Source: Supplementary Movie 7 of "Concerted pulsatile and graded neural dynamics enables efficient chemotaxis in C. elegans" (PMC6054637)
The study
The authors restrain young adult C. elegans in a microfluidic chip, flow smoothly changing concentrations of the attractive odorant diacetyl past the nose, and image calcium in chemosensory neurons, to learn how gradients are coded and used in navigation.

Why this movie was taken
Most chip recordings used 10 mM levamisole to reduce worm movement. This worm was not anesthetized, as a control for the drug. It was given a linear diacetyl gradient. Top left: green channel, GCaMP (brighter when calcium rises), used to record the AWA neuron; the exact strain is not stated for this movie (probably gpa-6::GCaMP3). Bottom left: red channel, rhodamine dye mixed with the diacetyl, reporting its concentration. Top right: fold-change fluorescence of the neuron (blue) and measured concentration (red, µM). Bottom right: measured concentration alone. The complete curves are drawn from the start; a vertical line appears to mark current time. Time axes run 0 to about 20 min; imaging was about 1.4 frames/s. No scale bar.

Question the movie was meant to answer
How does the neuron's calcium signal behave over time during a linear odorant gradient when no anesthetic is used, and does the anesthetic matter?

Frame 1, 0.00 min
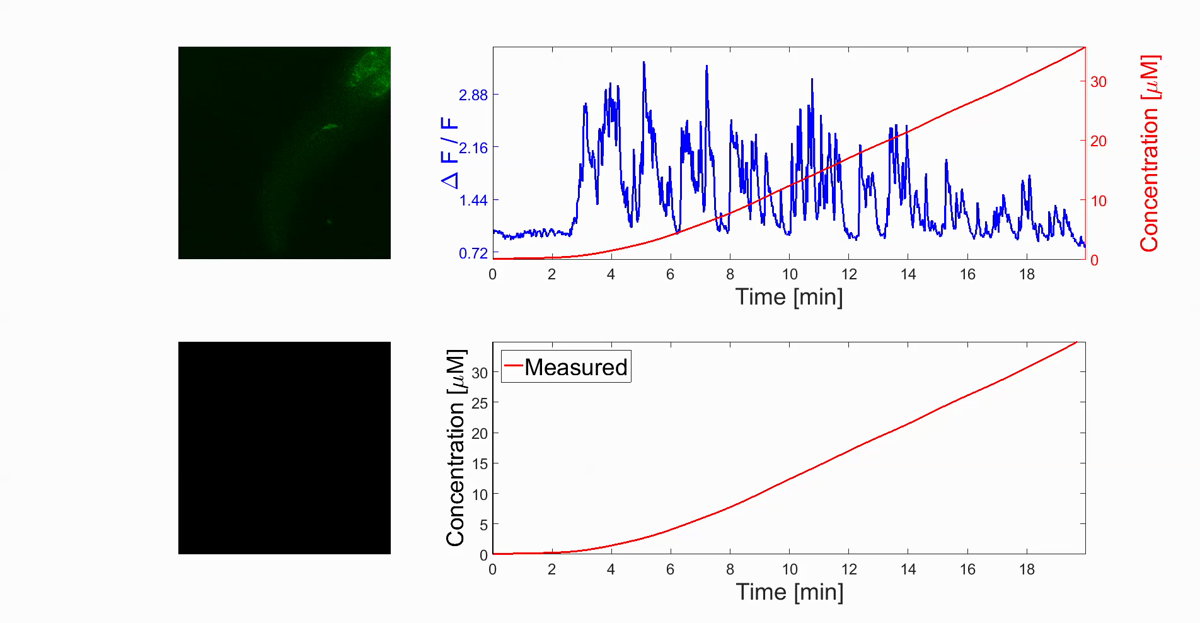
The AWA olfactory neuron is at rest, because the worm's nose is not yet receiving measurable diacetyl. The rhodamine mixed with the odorant is undetectable, the measured concentration is near zero, and GCaMP fluorescence sits at its baseline of about 1. The cell body is a small, dim spot in the head, with a faint process that is probably its dendrite running toward the nose. The granular glow farther back is probably gut autofluorescence, not neuronal calcium.

From other work, AWA's dendrite ends in a branched cilium at the nose tip, where diacetyl binds the G-protein-coupled receptor ODR-10. G-protein signalling opens the TRPV channels OSM-9/OCR-2, and the depolarization recruits voltage-gated calcium channels. AWA drives attraction through downstream interneurons, and its responses adapt to sustained odor.

The experiment asks how such an adapting cell encodes a slow, steady rise: by tracking concentration, responding once and falling silent, or signalling repeatedly. Levamisole activates acetylcholine receptors on muscle, and could alter neuronal activity indirectly, so this undrugged worm tests whether the response depends on it. The pre-drawn trace stays flat for about 2.5 minutes before large, repeated calcium rises begin, so the resting cell shows little spontaneous activity before the odorant climbs.

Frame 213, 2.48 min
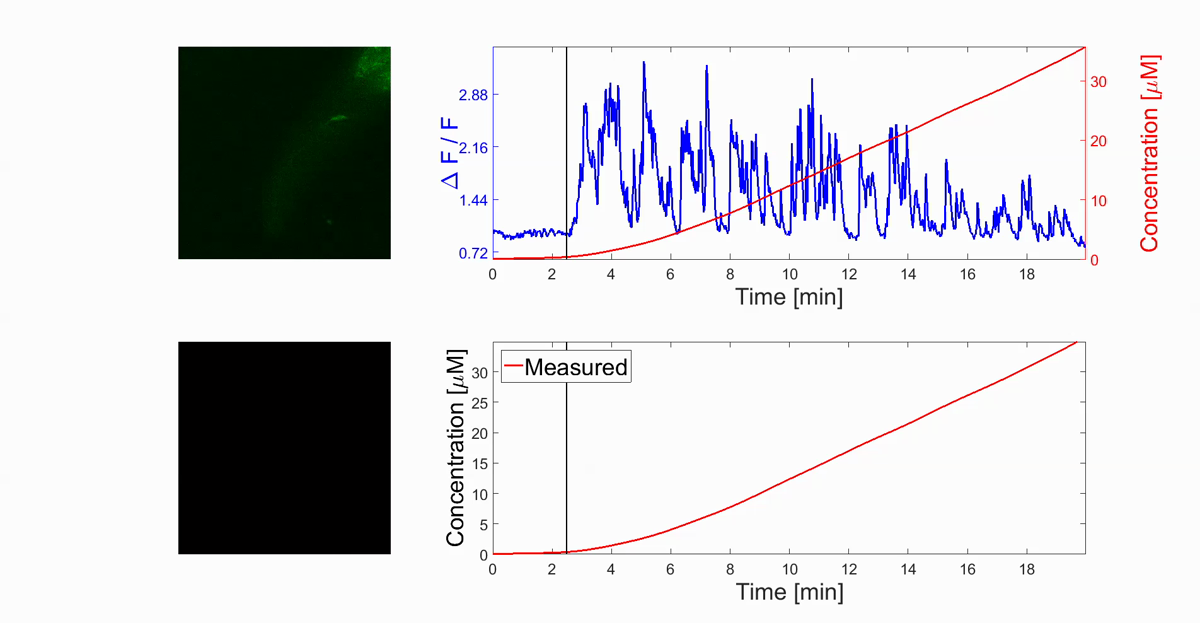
AWA stays at rest for these two and a half minutes even though the worm is moving, so neither body movement nor the motor activity behind it is enough to excite the cell. The cell body and the gut behind it shift back and forth as the undrugged animal strains in the channel. GCaMP nevertheless stays near 1, with only small, regular ripples between about 1 and 2.3 minutes. These are probably from movement and focus, though weak calcium fluctuations can't be excluded.

Diacetyl is only now beginning to reach the nose: measured concentration has just lifted off zero, to a few tenths of a micromolar at most, and the dye is still invisible in the image. In other work AWA responds to sudden steps of diacetyl below this level. The silence may therefore mean that the rise is still too slow to outrun adaptation, or simply that too few ODR-10 receptors are occupied to bring the cell to its calcium-channel threshold.

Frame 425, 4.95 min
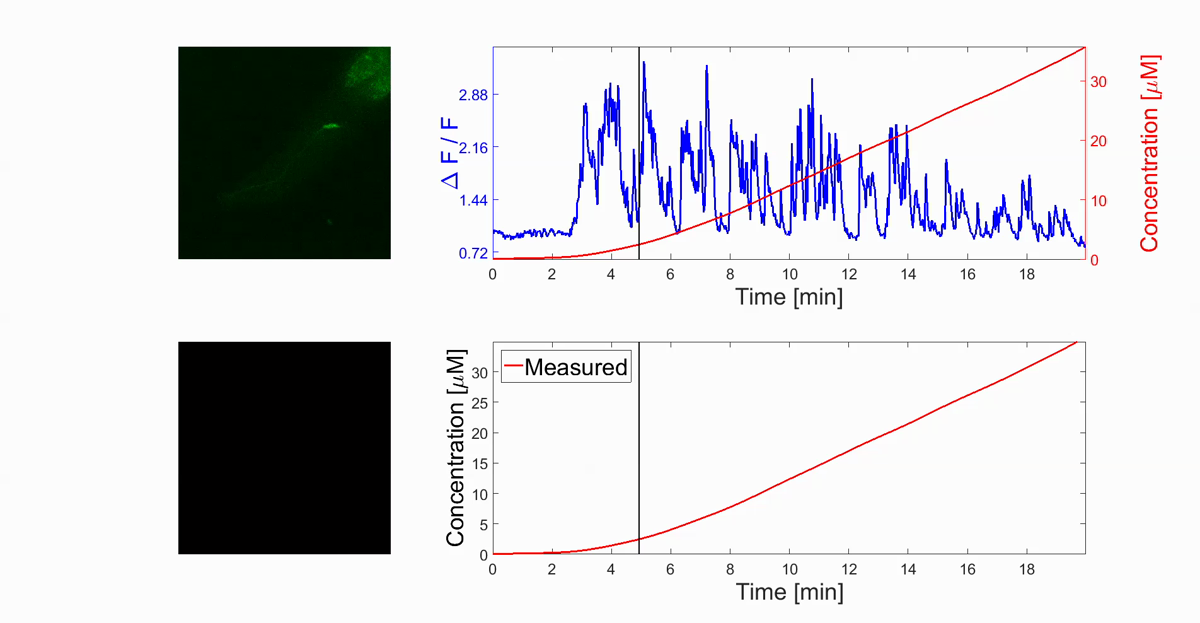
AWA has switched from silence to repeated calcium pulses, although diacetyl only climbs smoothly. GCaMP starts rising near 2.6 minutes, with diacetyl still below about 1 µM, and reaches about 2.7 by 3.1 minutes. It partly falls, then surges again to about 3 around 4 minutes, when the cell body and the thin process toward the nose both shine. By 4.7 minutes it is back near baseline, and a brief spike follows.

The signal collapses while diacetyl keeps increasing to about 2.5 µM, so AWA is not simply reporting concentration. The pulses probably arise inside the cell: odor-driven depolarization recruits voltage-gated calcium channels, then slower negative feedback, perhaps calcium-dependent, shuts the response down until rising odor overcomes it. Circuit feedback is also possible. Movement may add jitter, but the earlier movement produced only ripples, so it is unlikely to explain nearly threefold swings.

Levamisole is therefore not required for pulsing. Concentration and its slope rise together here, so the onset cannot show which one triggers it.

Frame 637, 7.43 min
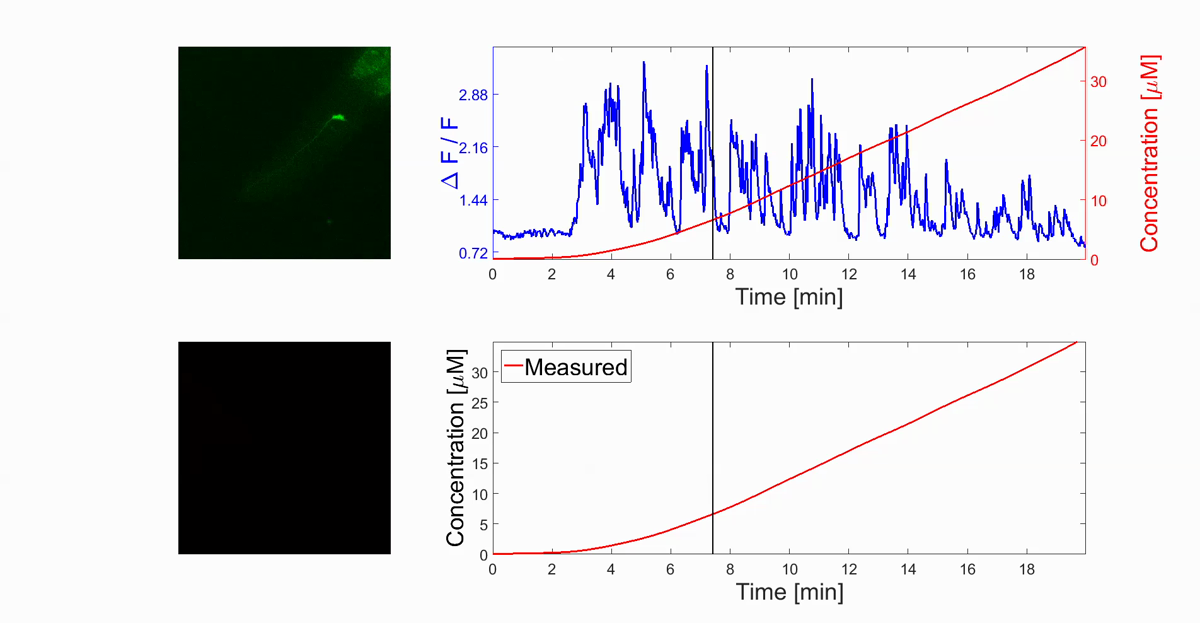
AWA keeps firing calcium pulses and resetting between them while diacetyl rises from about 2.5 to 6.5 µM. GCaMP peaks near 3.3 at about 5.1 minutes, steps down through smaller bumps to about 1 at 6.2, returns to about 2.5 by 6.5, then peaks again near 3.3 at 7.2. It is now falling, though the cell body and the thin dendrite toward the nose are still bright.

The two tallest peaks match although concentration more than doubled between them, so pulse height does not report absolute diacetyl. The return to baseline at 6.2, with odor still climbing, fits strong negative feedback that then recovers, rather than lasting desensitization. Head posture changes too, however. The head is bent to one side, which I will call side one, at both tall peaks, and curled to the opposite side, side two, at the reset. A worm lying on its side bends dorsally or ventrally, but the movie does not show which is which. Before odor arrived, bending either way left GCaMP near 1, so posture does not simply hide or expose the cell; motor feedback or odor reaching the nose differently could couple the two.

In other work AWA fires regenerative spikes through the EGL-19 calcium channel, ended by potassium channels; these slower pulses may be groups of such spikes, which imaging at 1.4 frames/s could not resolve.

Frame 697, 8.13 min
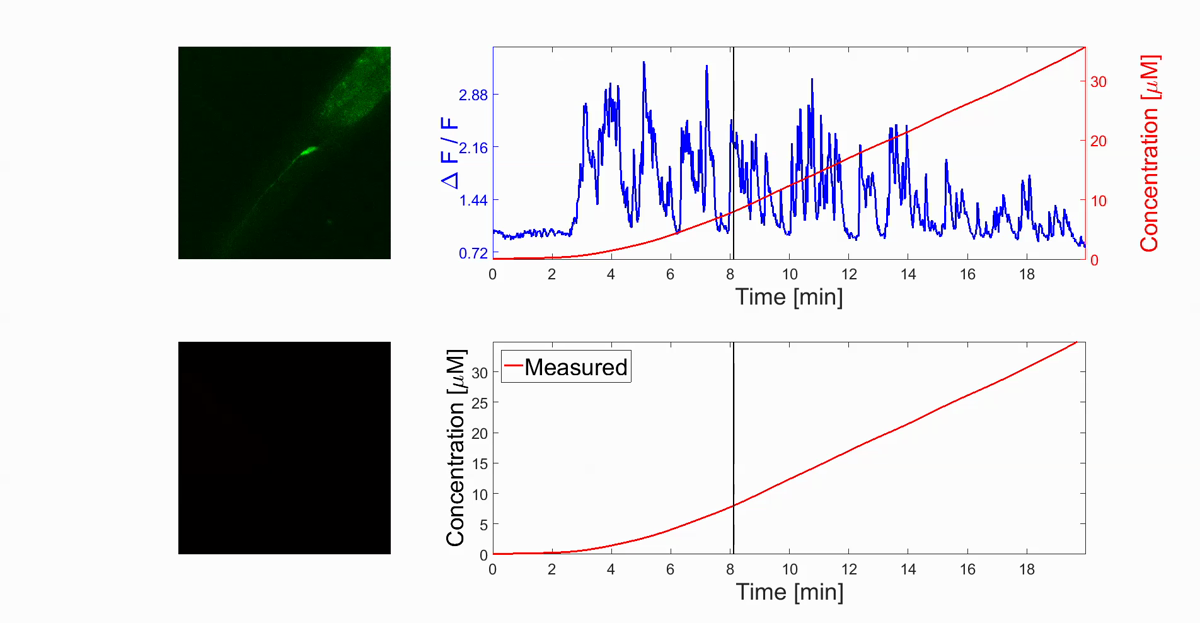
AWA completes another reset and fires again. GCaMP falls to about 1 by 7.6 minutes, stays near there for roughly 20 seconds with one tiny bump, then climbs to about 2.5 by 8.1 minutes. Cell body and dendrite are already bright at 8.01 minutes, so most of the rise takes only seconds. Diacetyl climbs smoothly from about 6.5 to 8 µM throughout, so no measured jump in odor triggers the pulse. A regenerative threshold, crossed as negative feedback wears off, would probably explain this quiet gap and fast restart.

The unanesthetized worm also curls its head strongly toward side two while AWA is quiet, as at the 6.2-minute reset, and uncurls within a few seconds as AWA fires. Bending could alter the odor reaching the nose, or motor circuits could influence AWA, or the reverse. The gut stays similarly bright as the neuron lights up, which argues against focus alone, but two coincidences cannot show that posture and firing are linked.

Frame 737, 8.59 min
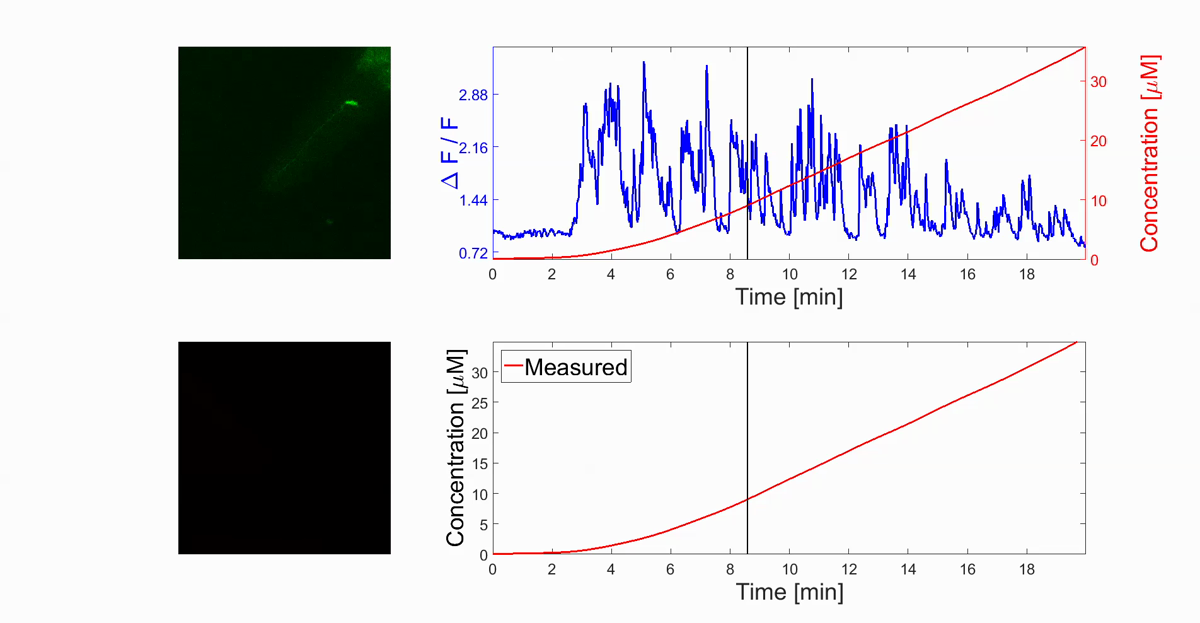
AWA is coming down from its pulse in uneven steps, without the clean reset seen before. GCaMP drops from about 2.5 and flickers between roughly 2.2 and 1.5, staying above baseline. The dendrite fades, reappears and fades again while the cell body stays visible. Diacetyl rises smoothly from about 8 to 9 µM, so these fluctuations do not follow measured odor. Negative feedback is probably only partial here, allowing small regenerative events to restart before calcium is cleared.

The undrugged worm also pulls its head back along the channel, most clearly between about 8.2 and 8.4 minutes, carrying the neuron and gut backward together. AWA stays active during this retreat, so withdrawal does not silence it outright. Retraction could still reduce odor delivery at the nose in a way the measured curve may not capture, and the changed tilt and focus probably explain some of the dendrite's dimming. The small fluctuations are therefore weaker evidence for neuronal dynamics than the earlier large pulses.

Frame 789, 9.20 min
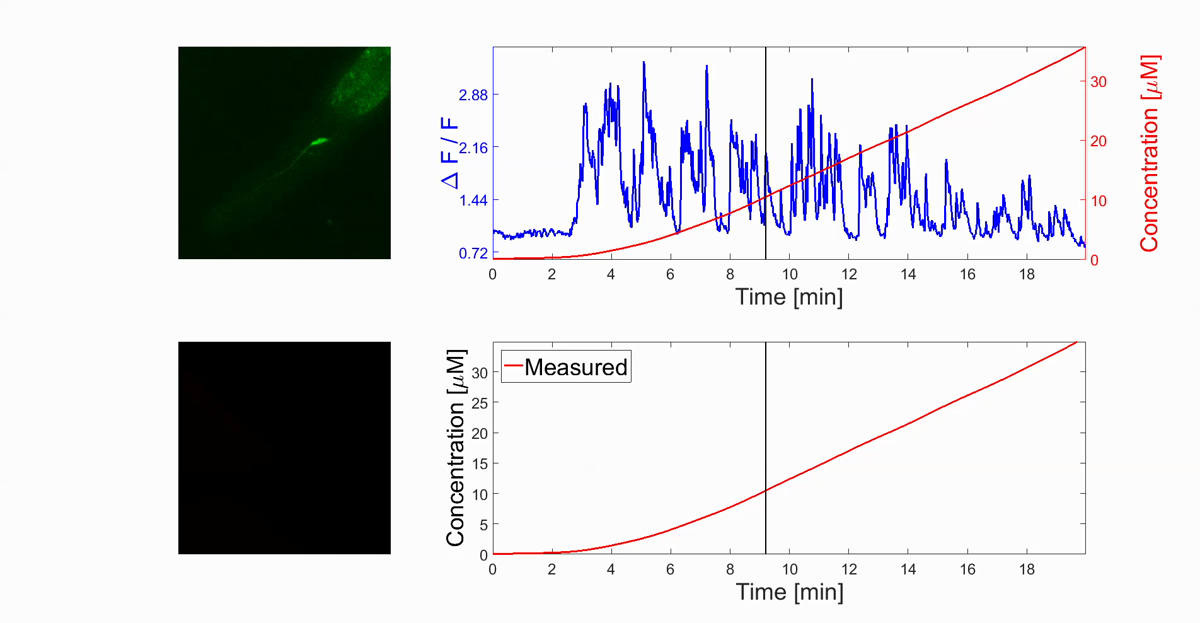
AWA recovers from its partial shutdown and fires two more calcium pulses, now in quick succession. GCaMP climbs back to about 2.3 around 8.8 to 8.9 minutes, drops close to baseline by about 9.1, then jumps to about 2 within seconds at 9.2. The cell body and dendrite light up in both pulses, and the dendrite almost vanishes between them. Diacetyl rises only from about 9 to 10.5 µM, so AWA probably still restarts on its own once negative feedback wears off, here after a very short gap.

The head swings through both sides. It is strongly bent toward side one during the first pulse, bends toward side two while AWA dims, and comes back to nearly straight as AWA fires again at 9.2. Straightness is therefore not what goes with firing: AWA is active with a strong bend one way and dim with a bend the other way, as in the earlier pauses. The worm also pushes forward, reversing its retreat, and the gut stays similarly bright through the dip, which argues against general focus loss. Odor access could differ with the side of the bend, or head motor circuits and AWA could influence each other; the movie cannot separate these.

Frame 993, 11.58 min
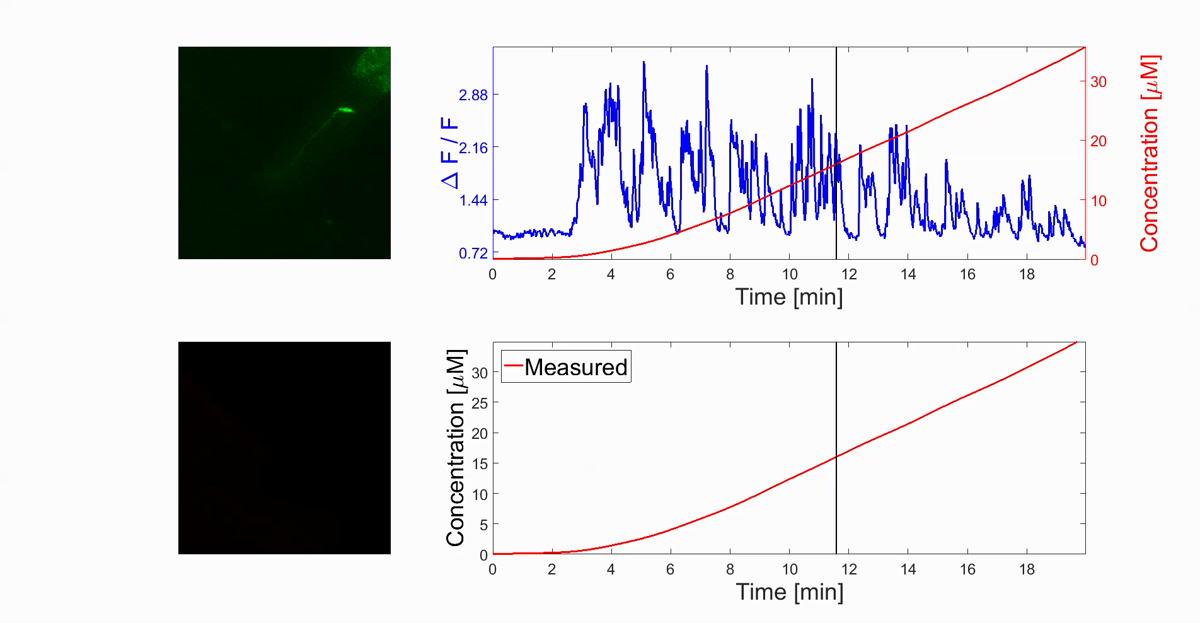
AWA resets fully, then fires a burst of calcium pulses with only partial recovery between them. GCaMP falls from about 2 at 9.2 minutes, through a small bump, to about 1 just before 10. It then jumps above 2 within seconds and peaks repeatedly, reaching about 3.1 near 10.8. Later peaks are lower, about 2.3 to 2.6, and the signal is still elevated now. Slow negative feedback probably sets the long pause, while a faster, incomplete shutdown divides the burst.

Diacetyl rises from about 10.5 to 16 µM, now at a nearly constant rate of 2.3 µM per minute. AWA therefore does not need an accelerating rise to keep pulsing, and its pulse height tracks neither concentration nor slope.

The head is curled toward side two in the pause and loosens briefly as AWA restarts, but then stays mostly curled that way while AWA fires several pulses, including at 10.39 minutes. This is the clearest exception so far: a curl toward side two often goes with silence but does not impose it. The tallest peak still comes as the head swings over to side one. The worm later pulls back, yet AWA still pulses.

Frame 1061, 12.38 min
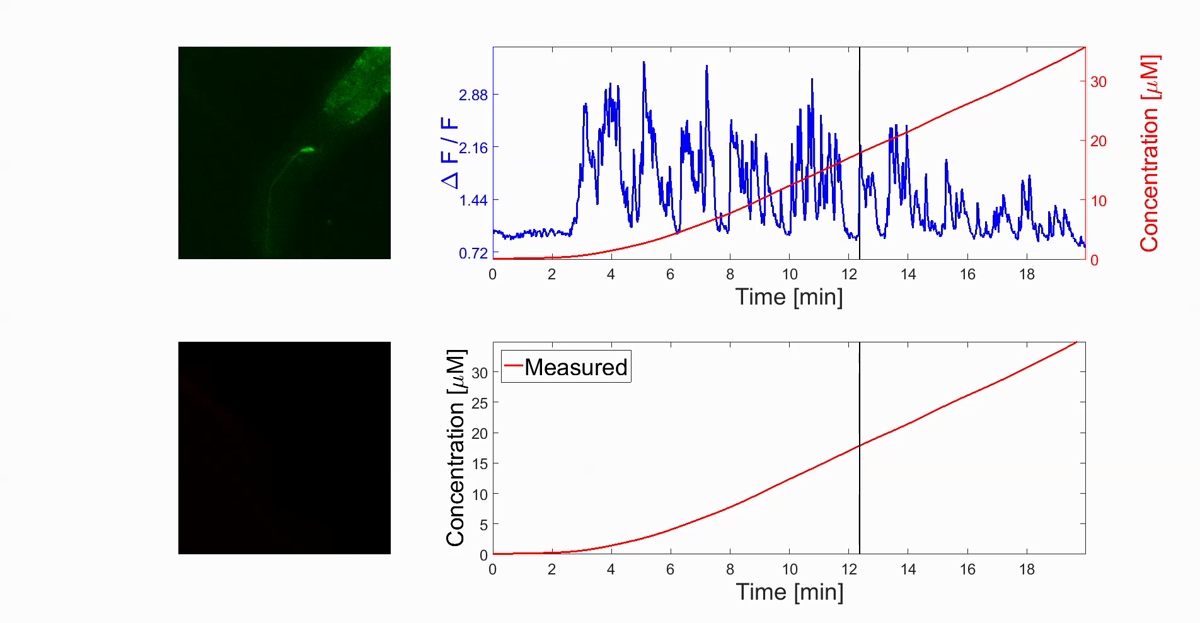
AWA ends its burst with a full shutdown, stays silent for nearly half a minute, then fires again. GCaMP falls from about 2.3 to about 1 by roughly 11.9 minutes. The cell body dims and the dendrite nearly disappears until 12.25, then both light up by 12.38 as the signal jumps to about 2.2. Diacetyl climbs steadily from about 16 to 18 µM, so neither the silence nor the restart follows a measured change in odor. This supports slow negative feedback that builds up over a burst and then wears off until AWA crosses its regenerative threshold again.

The worm pushes forward and curls its head strongly toward side two throughout the silence, then partly uncurls as AWA fires. The same pairing marked the pauses at 6.2, 7.7 and 9.9 minutes, despite the exception at 10.4, so it is becoming hard to dismiss as chance. The gut stays bright while AWA is dim, so general focus loss is unlikely. In other work AWA activity suppresses turning, so quiet periods might permit bending, but bending could also change odor access, or head motor circuits could feed back on AWA.

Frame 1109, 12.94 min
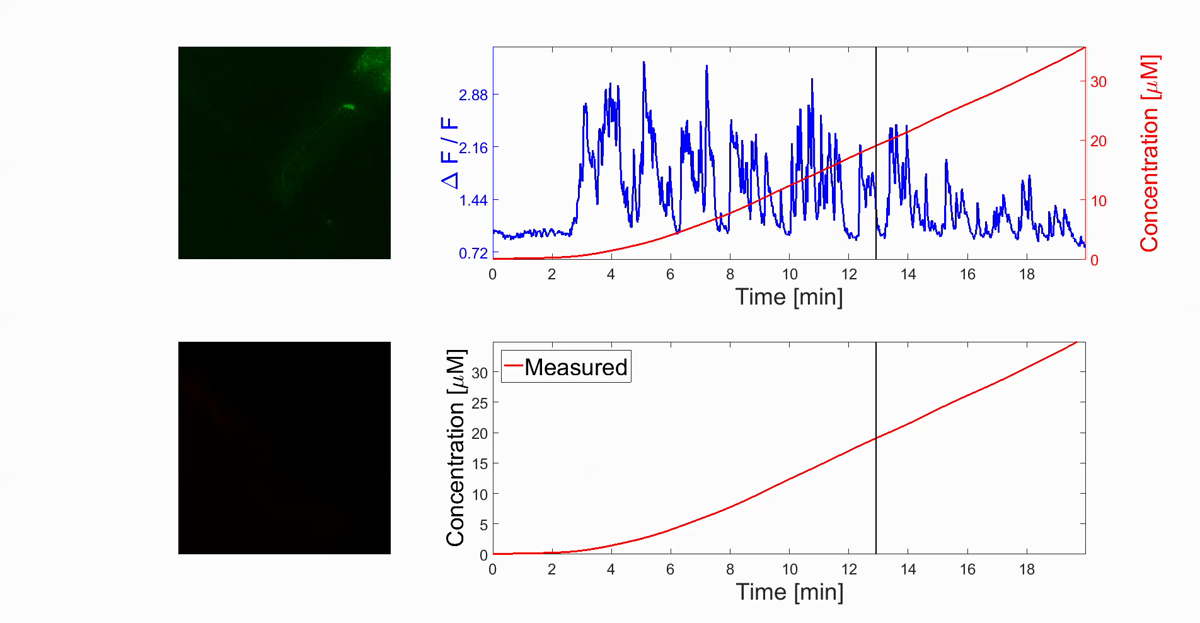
AWA lets its new pulse decay in two stages, with a weaker rebound before it shuts down. GCaMP falls from about 2.2 to 1.4-1.6 by roughly 12.6 minutes, recovers to about 1.8 near 12.8, then drops close to baseline by 12.94. Measured diacetyl climbs steadily from about 18 to 19 µM, so it explains neither the rebound nor the shutdown. Negative feedback is probably incomplete at first, allowing a small regenerative event before it closes the response.

The worm swings its head from side to side while working backward along the channel. AWA stays above baseline as its dendrite bends strongly toward side one, curves mildly the other way and straightens, then shuts down as the head turns clearly toward side two. Firing therefore does not require a straight posture, but the order again fits silence going with a curl toward that one side.

The last drop is probably real neuronal silencing. By 12.94 the retreat has carried much of the gut out of view, but the part still visible is as bright and granular as before.

